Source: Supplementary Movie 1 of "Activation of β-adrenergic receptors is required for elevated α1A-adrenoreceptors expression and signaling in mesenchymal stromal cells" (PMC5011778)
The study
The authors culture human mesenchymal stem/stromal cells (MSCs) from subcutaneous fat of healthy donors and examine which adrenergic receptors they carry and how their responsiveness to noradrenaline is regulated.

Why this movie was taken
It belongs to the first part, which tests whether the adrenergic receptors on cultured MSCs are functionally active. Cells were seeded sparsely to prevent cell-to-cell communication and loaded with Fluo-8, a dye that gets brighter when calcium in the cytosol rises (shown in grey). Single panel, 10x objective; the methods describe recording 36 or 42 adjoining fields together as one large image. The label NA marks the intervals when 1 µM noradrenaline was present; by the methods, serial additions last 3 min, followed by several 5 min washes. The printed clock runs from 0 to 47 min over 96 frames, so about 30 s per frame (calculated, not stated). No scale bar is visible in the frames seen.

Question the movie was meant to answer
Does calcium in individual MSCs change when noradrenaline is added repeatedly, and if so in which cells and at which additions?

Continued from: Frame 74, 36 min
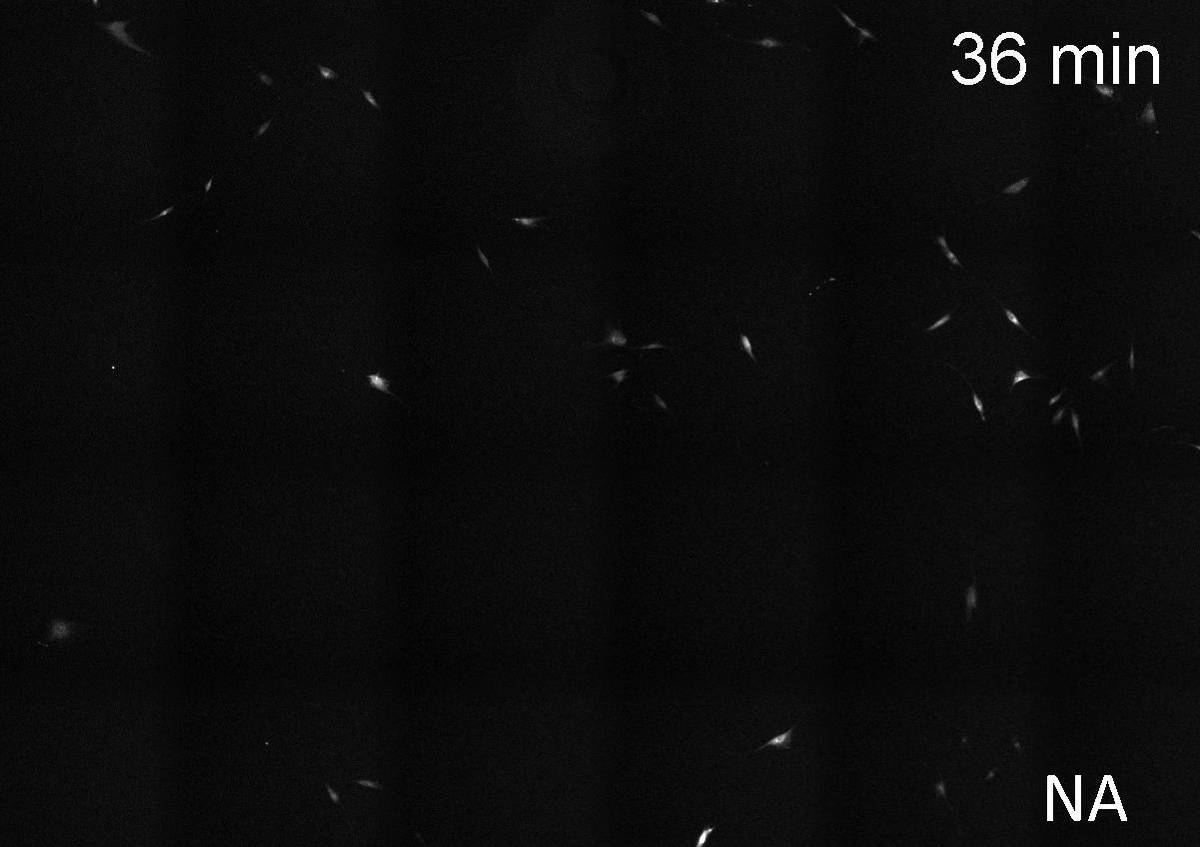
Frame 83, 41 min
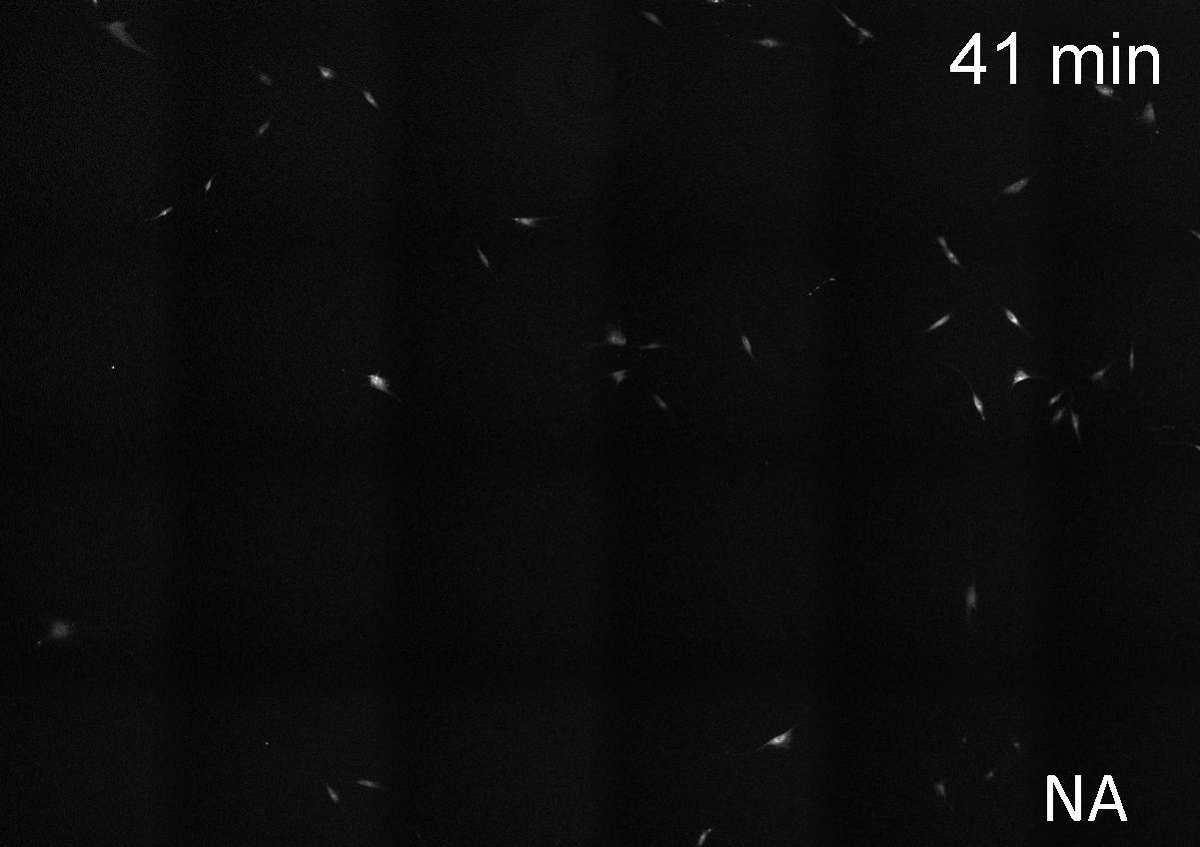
The lone spindle loses its calcium plateau for a third time around noradrenaline withdrawal: it has already fallen almost to rest at 37 min under the last visible label, and shows no rebound. The three exposures lasted roughly 12, 9.5 and 6.5 min, yet the plateau ended at the close of each. That favours dependence on agonist, with Gq and IP3 signalling falling when the drug leaves, over a plateau that ends after a fixed time. The label probably lags the solution change slightly.

The cell at the lower edge loses nearly all its flare within half a minute and then settles over a few minutes, which fits one brief calcium burst followed by clearance. The flat cell at the far left does not flare during this wash and keeps only a bright bead where its process had been.

Noradrenaline returns at 41 min for a fourth exposure. No cell answers yet: the lone spindle, which brightened in the first labelled frame of the second and third exposures, is still at its resting level, so the drug has probably not reached it. The triangular cell and its group remain steady.

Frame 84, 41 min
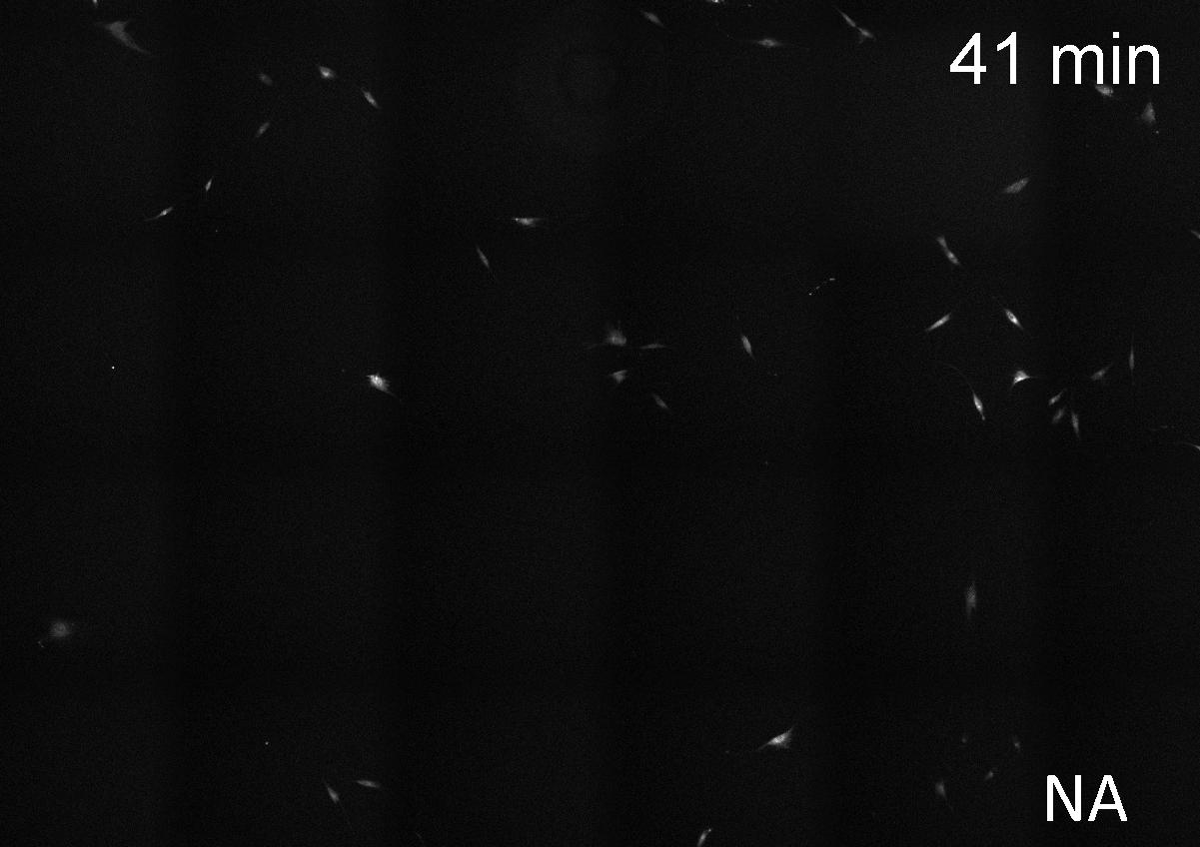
The cells are just beginning to answer the fourth noradrenaline exposure, about half a minute after the label returned. The lone spindle between the central and right-hand groups brightens by about a fifth over a very steady resting level, and the lower-left spindle by a little over a tenth. The background lifts slightly here, but much less than these bodies do, so the lone spindle's change is probably the first calcium release. The flat cell at the far left and the triangular cell hold steady. A spindle near the triangular cell, on the side facing the lone spindle, also brightens by roughly a fifth without a change of position; this small rise could be calcium or a slight tilt of the cell.

In the earlier exposures the lone spindle flared in the frame after the label appeared. This dose therefore starts about half a minute later relative to its label, more likely through mixing or label timing than through failing receptors. If both spindles stay quiet over the next minute, desensitization or depleted stores would become plausible.

The thin tail of the spindle beside the triangular cell shifts slightly while its body stays equally bright, again suggesting fluid movement.

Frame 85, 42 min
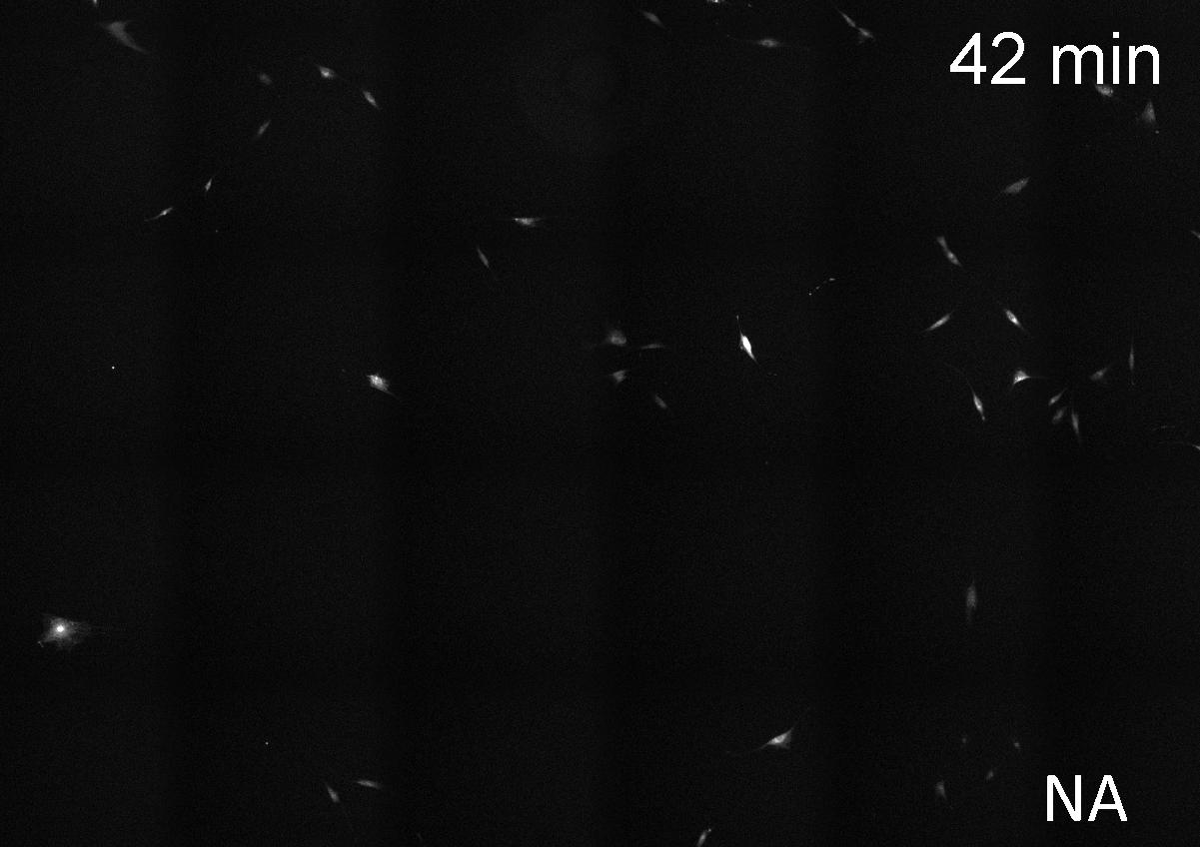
The lone spindle answers noradrenaline for a fourth time: its calcium jumps from near baseline to a bright peak in this interval, lighting the body and the thin processes at both ends. The peak is only slightly lower than at the first dose, so its receptors and releasable stores are still working after three earlier exposures.

The flat cell at the far left flares at the same time, brightest over its thick centre and reaching into its spread edges. It answered the first two doses strongly and gave no visible response to the third, so lasting desensitization now looks unlikely. The failed third dose came about two minutes after its drug-free flare, whereas this one follows some 13 quiet minutes and the second followed about ten, which fits stores that needed time to refill. A burst missed between frames at the third dose remains possible. The process it drew in at 30 min is not lit again and only a bead remains there, which supports true retraction.

The lower-left spindle that responded before shows only a slight rise, about a fifth above rest; it also lagged at the third dose. The triangular cell stays silent.

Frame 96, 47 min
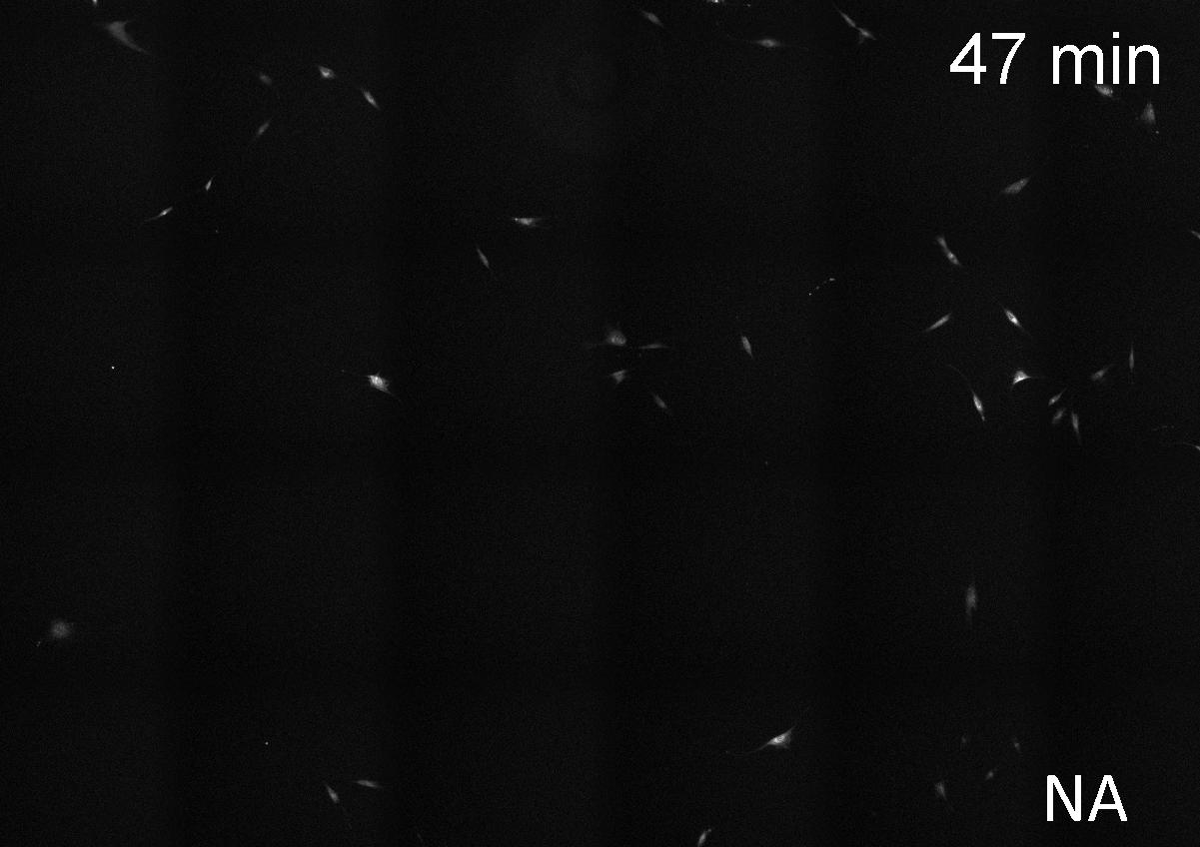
The responders clear the fourth calcium rise at their own speeds. The flat cell at the far left falls back to a dim glow within half a minute and does not flare again, which fits one short burst of store release ended by pumps. The lone spindle stays bright to about 43 min, then fades smoothly through 44 to 46 min to near its resting level by 47 min, probably as calcium release and entry decline.

The spindle passes through its former plateau level without pausing, although the NA label is still on. An unlabelled solution change could explain this, as the label lagged before, but so could desensitization or the plateau ending by itself, so my case for agonist dependence is weaker here.

The lower-left spindle that answered the first three doses rises by only about a quarter for two minutes or so, roughly a tenth of its earlier responses. Because those lasted longer than the interval between several frames, a full response is unlikely to have been missed; desensitization or depleted stores are more likely. The triangular cell has stayed silent through all four exposures, and large calcium responses have stayed confined to three cells of roughly fifty.

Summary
These human fat-derived stromal cells can sense noradrenaline through several receptor types, and Fluo-8 reports only the branch that raises cytosolic calcium. From other work, α1 receptors act through Gq and IP3 to release calcium from the endoplasmic reticulum, and pumps then clear it; in primary cells of this kind α2 receptors can also raise calcium (PMC6321284). At rest (0–1 min) the cells held steady calcium. In the first exposure, the lone spindle, a flat cell at the far left and one lower-left spindle flared by 2 min, while most cells stayed silent. The lone spindle flared again by 19, 32 and 42 min. The lower-left spindle answered strongly at 19 and 33 min but only weakly in the fourth exposure. The flat cell answered strongly at 19 and 42 min, and not visibly in the third exposure. It also flared at 7 min with the drug present, and on one side at 29 min without it, as it drew in a process. The lone spindle held a plateau of about twice its resting signal or more, which ended near each of the first three withdrawals, but by 47 min it was near rest with the label still on.

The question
The movie answers it for these cells. Calcium does change with repeated noradrenaline, but strongly in only three of roughly fifty cells, in line with the 7.5% of primary cells reported to respond elsewhere (PMC6321284). The lone spindle answers all four labelled exposures, the lower-left spindle the first three and weakly the fourth, and the flat cell the first, second and fourth. Strong rises usually follow the label within half a minute to a minute. One slender spindle beside the triangular cell rises by about 40% at the second exposure only. A spindle on the near side of that group shows a small dip, often after a slight rise, at every addition, too small to tell calcium from a tilt of the cell. The triangular cell never responds. Sampling every 30 s could miss bursts as short as the flat cell's, and no blocker or positive control identifies the receptor.

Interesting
The lone spindle keeps calcium raised for minutes and loses it near withdrawal after exposures of about 12, 9.5 and 6.5 min. Continued receptor drive and calcium entry may sustain it. I am moderately sure for three exposures, less so after the fourth, when it fell smoothly to rest under the label. Removing external calcium, or adding an α1 blocker mid-plateau, would test this.

Two cells show calcium rises in processes that then retract without added drug: the cell at the lower edge at 15 min and the flat cell at 29 min. Detachment may admit calcium, or calcium may drive the retraction. The flat cell then misses the third dose two minutes later and answers the fourth, as if its stores needed refilling. Confidence is low, since a burst could have been missed. Faster imaging, a gentle mechanical tug and an endoplasmic reticulum calcium sensor would help.

The lower-left spindle responds late at the third dose and only weakly at the fourth. It may be desensitizing or running short of releasable calcium, while the lone spindle is not. Confidence is moderate that the response weakened and low about why. Longer washes and a final ionomycin or ATP challenge would help separate these.

